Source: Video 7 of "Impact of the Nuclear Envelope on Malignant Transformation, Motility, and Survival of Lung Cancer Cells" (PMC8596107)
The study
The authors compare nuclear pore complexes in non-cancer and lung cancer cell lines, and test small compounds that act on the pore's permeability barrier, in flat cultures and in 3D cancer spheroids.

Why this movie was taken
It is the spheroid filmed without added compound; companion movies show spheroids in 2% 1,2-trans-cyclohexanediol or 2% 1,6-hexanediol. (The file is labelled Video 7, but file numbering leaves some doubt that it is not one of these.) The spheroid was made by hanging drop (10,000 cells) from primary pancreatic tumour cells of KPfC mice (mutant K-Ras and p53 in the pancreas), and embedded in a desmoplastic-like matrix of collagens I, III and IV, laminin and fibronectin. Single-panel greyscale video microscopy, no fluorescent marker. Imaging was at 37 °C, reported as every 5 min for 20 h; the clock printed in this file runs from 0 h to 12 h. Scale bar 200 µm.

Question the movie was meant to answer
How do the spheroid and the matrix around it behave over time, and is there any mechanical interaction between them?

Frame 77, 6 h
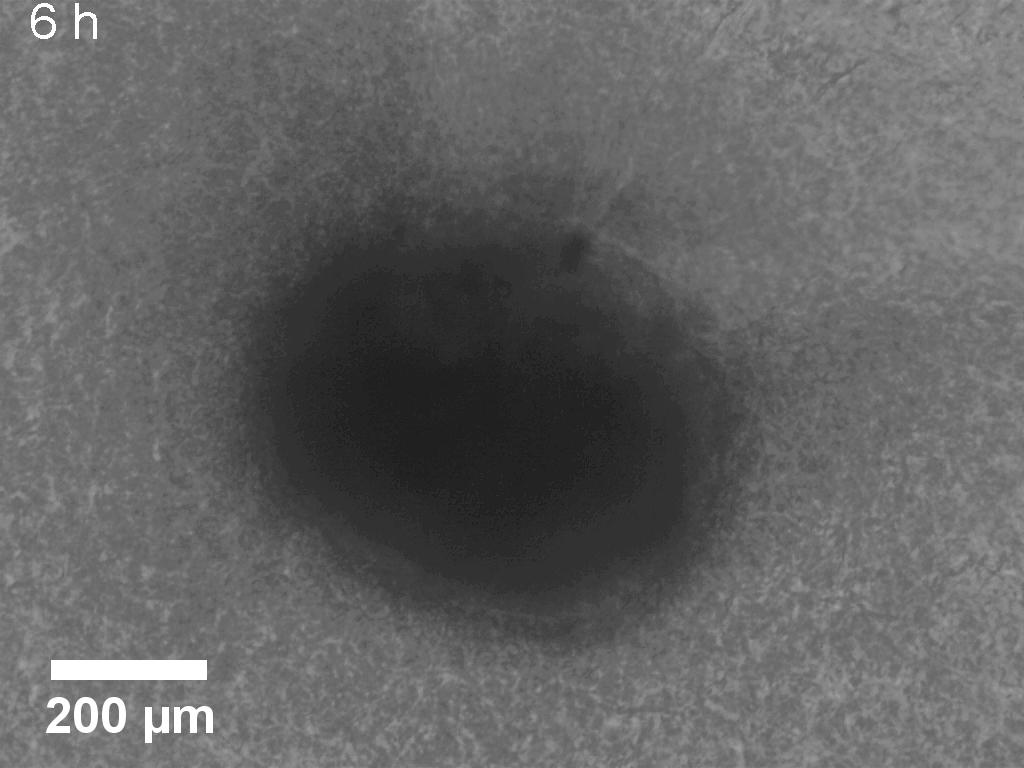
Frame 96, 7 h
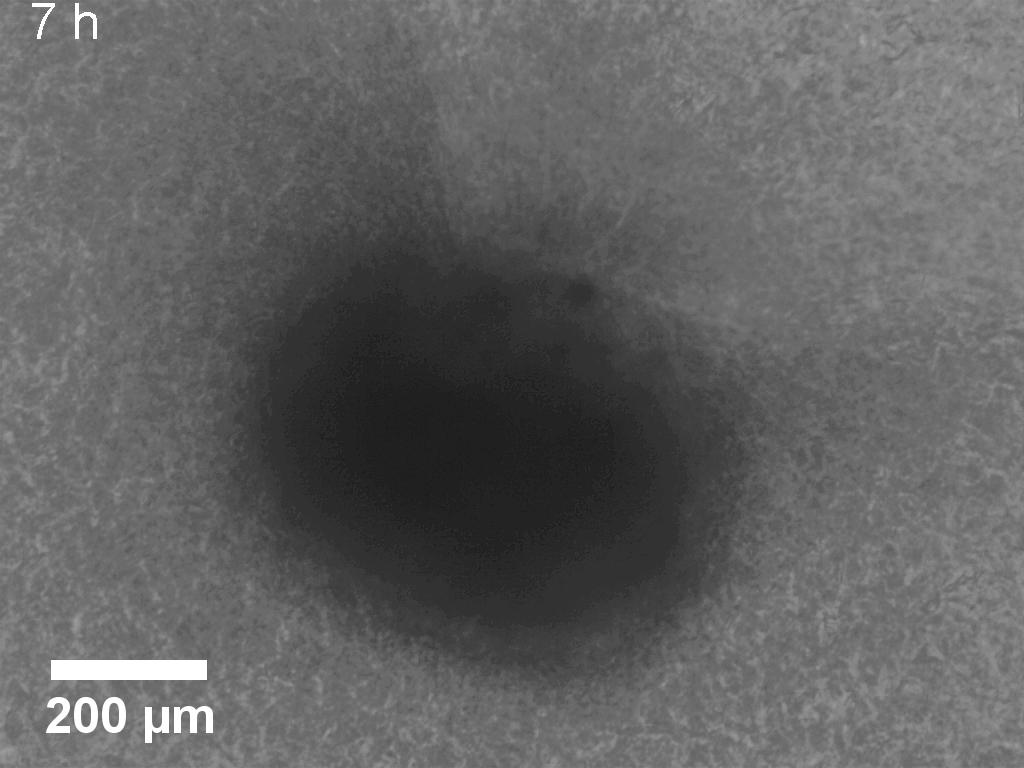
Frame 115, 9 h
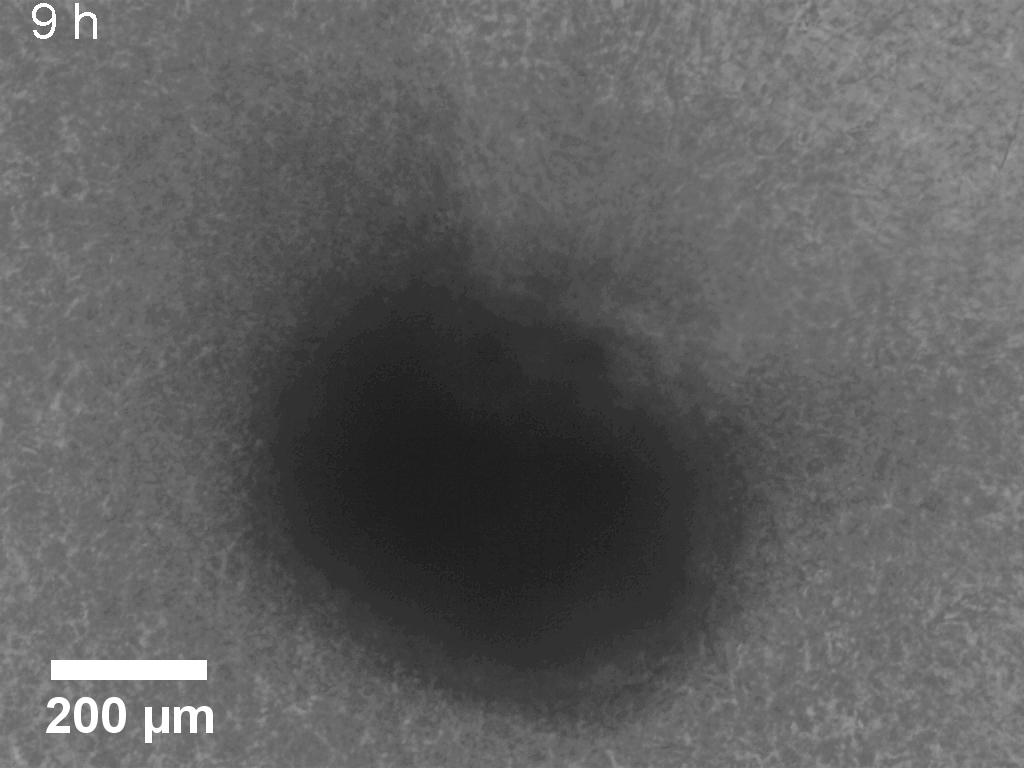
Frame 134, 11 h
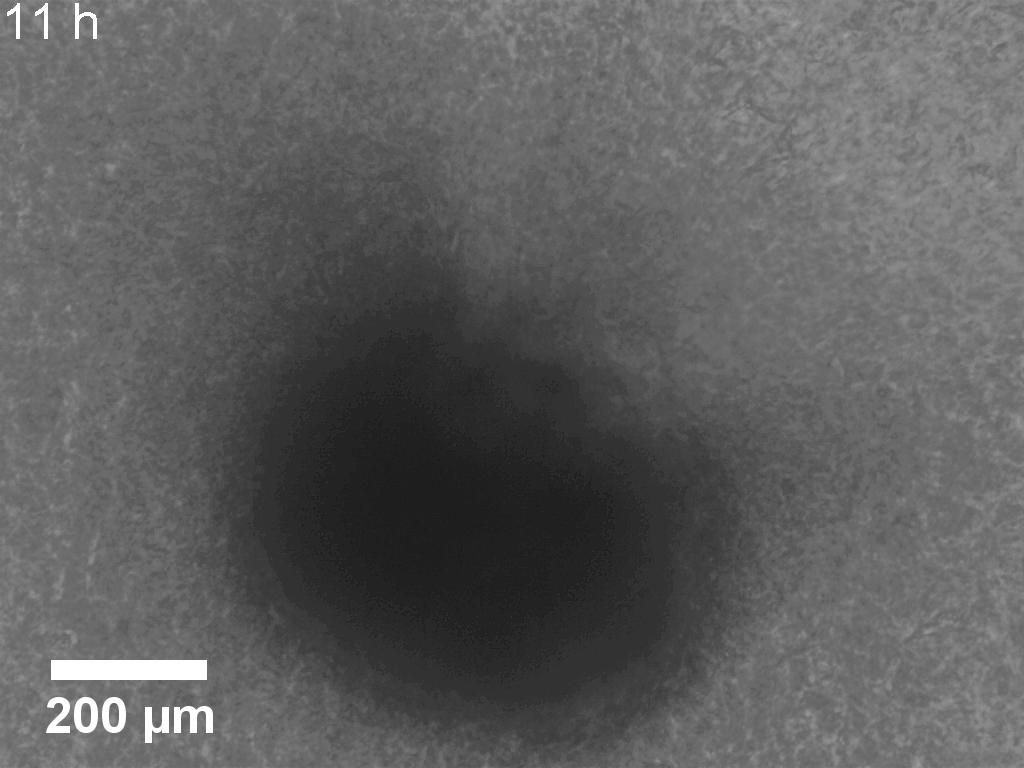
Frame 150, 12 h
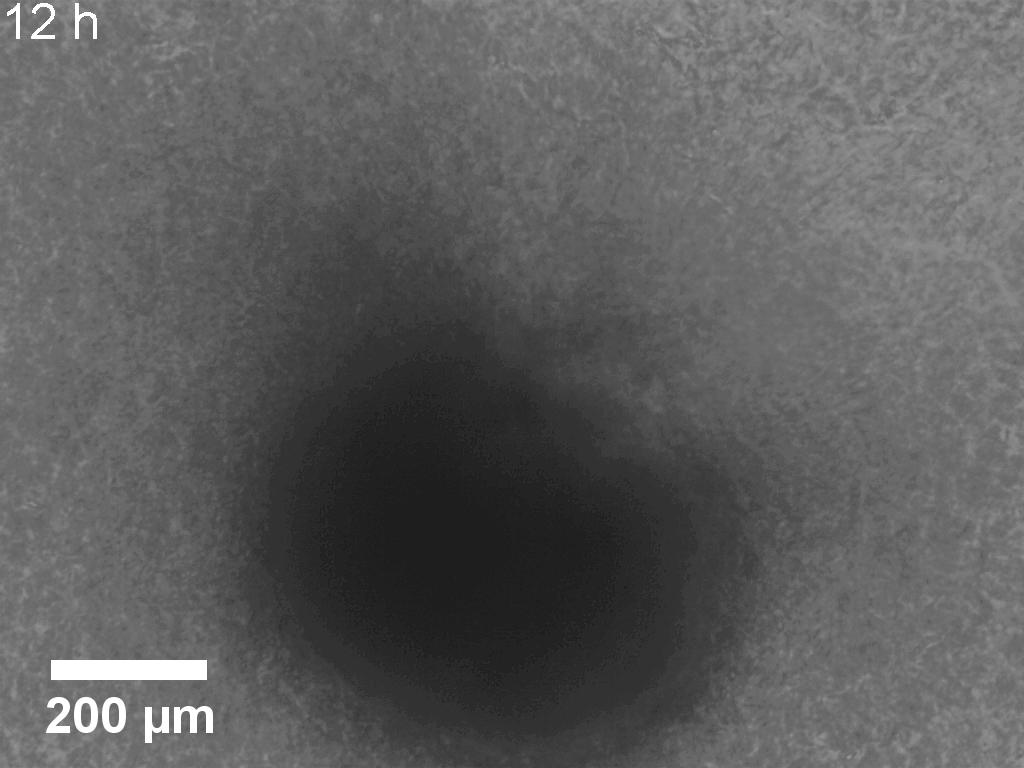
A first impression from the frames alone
Two dense radial bands bound a paler wedge of gel facing the loose flank. The notes describe the two dense zones separately, but together they frame one paler sector whose tip rests on the loose flank. The band above the shoulder has a nearly straight, sharp edge by 7 h, which gradual fibre recruitment would not readily produce. Matrix drawn toward a body is squeezed around its circumference, so it could buckle into radial folds. The edges could also be shear zones between faster and slower gel, or the margins of a thinner or separately cast layer. A paler patch is already present in this region at 0 h, so a pre-existing gel defect may have set the pattern. Fold, shear zone and casting defect are all inferences.

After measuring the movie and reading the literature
Darkened bands flank a faster-moving wedge of gel
Around the one untreated tumour spheroid filmed, a sector of collagen gel is reeled in faster than the gel on either side; it shears along its two edges from about the fifth hour, and dark bands deepen beside them.

What could not be tested comes first. There is one untreated spheroid, no depth data, and no view of how the gel is attached. The mechanism below is inference.

The first reader saw two dense bands framing a paler wedge of gel and offered fold, shear zone or casting defect. Bands and wedge are real in 1 of 1 untreated spheroid. Two dark arms and a pale trough appear in 4 of 4 time windows. They are faint in the first three hours and deepen, so they begin before frame 64. The straight left edge is sharpest at 7-9 h and later blurs. It follows stage drift better than it holds a camera position, so a fixed shadow is unlikely.

Tracking gel texture supports part of the shear reading. The wedge moves inward faster than both flanks in 4, 4 and 3 of 4 windows, depending on which of three gel regions is taken as still. Shear needs no such reference. It has the expected sign at the right margin in 3 of 4 windows, at the left in 2, and at both in 2 (frames 65-125). An imposed step was recovered but blurred to 50-60 px, so seam width is unknown. Both treated spheroids show almost no gel motion.

The folding argument gains less. Margins are compressed more than the flanks, but most of that is the geometry of gel flowing inward. They exceed the wedge interior in only 1 of 4 windows on each side, and fall below it in the last. Gel does converge locally at the left edge. Darkness is not in-plane compaction: the wedge centre shrank more than the left band and darkened less. Thickness, layering, fibre arrangement or illumination must contribute. A fold stays possible and unproved.

What sets the sector? The angular pattern is present early, which favours a pre-existing difference in the gel. The spheroid moves roughly 105-125 µm away from the wedge, judged against 3 of 3 gel regions. I infer that the upper-right gel is less firmly held or softer. Stronger pulling by the loose flank is not excluded.

In the passages read, the source paper says only that control spheroids pull on the matrix and treated ones do not; Figure 6 and the supplement add no matrix measurement. Radial dense bands around contracting bodies are known (PMC11244807), as is uneven deformation around tumour spheroids (PMC7192581). What is left is one example in which dark arms flank a faster, sheared sector: a new case of a known kind, quite possibly set by how the gel was mounted.

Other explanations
1. Fixed shadow or optical edge, ~3%. Against: the edge follows stage drift. A static brightness gradient (upper right brighter at frame 1) does add to the wedge's pallor.

2. Fibre-compression instability in uniform gel (PMC11244807), ~15% as sole cause. For: radial dense bands around a contracting body. Against: margins are not consistently more compressed than the wedge, and that work reports many fine hairs around large bodies, not two broad arms.

3. Out-of-plane fold or overlapping layers, ~25%, compatible with the main explanation. For: straight edge, convergence at the left edge, darkening beyond in-plane compaction, wedge texture loss. Against: no z data; texture loss also fits defocus; no consistent excess compression.

4. Pre-existing thin, pale or separately cast gel sets the pattern, ~25%, overlapping with the main explanation. For: the angular pattern is present at frames 5-35. Against: no sharp left edge at frame 1.

5. Stronger local traction by the loose flank, ~15%. For: the wedge faces it. Against: the spheroid moves away from the wedge. Not excluded.

The likelihoods overlap and need not sum to one.

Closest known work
NEAREST: PMC11244807 (opened). Fibre-network model with review of experiments: a contracting body produces narrow densified bands running radially into the matrix. Same: radial dense bands around a contracting body. Differs: symmetric loading, crushed bands, many fine hairs around large bodies; no fast sector with sheared margins in the passages read.

PMC7192581 (opened): tumour spheroids and tumoroids in collagen; asymmetric deformation in some spheroids and most tumoroids, analysed by angle. Same: directional unevenness. Differs: no band-bounded sector in the passages read.

PMC11069407 (opened) and PMC11078555 (opened): spheroid or explant contraction of collagen; no such sector in the passages read.

PMC4896628, PMC4791242, PMC3382645 and PMC5799209: seen in search only, not opened.

Left as new: the coincidence, in one spheroid, of two broad dark arms with the sides of a faster, paler sector that shears at both margins in the later half.

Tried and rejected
- 'Both margins are specially crushed around the circumference' was my first reading. Subtracting the geometric term and comparing with the wedge interior withdrew it: excess in 1 of 4 windows per side, reversed in the last.
- 'Fast sector from the first hours' weakened: one of three references fails at frames 5-35.
- 'Spheroid moves down and left' narrowed: down against 3 of 3 references, left against 2 of 3; away from the wedge in 3 of 3.
- 'Dark means most compacted in plane' failed.
- A speed step exactly at the visible left edge was not seen; the rise lies mostly 30-60 px on the dark side.
- Bright strands near the top at frames 10-30 as precursor: back-tracked edge points lie to their left.
- Fixed-window phase correlation for drift disagreed with local tracking and was replaced.
- Flow inside the opaque spheroid and over the scale bar is unreliable and ignored.

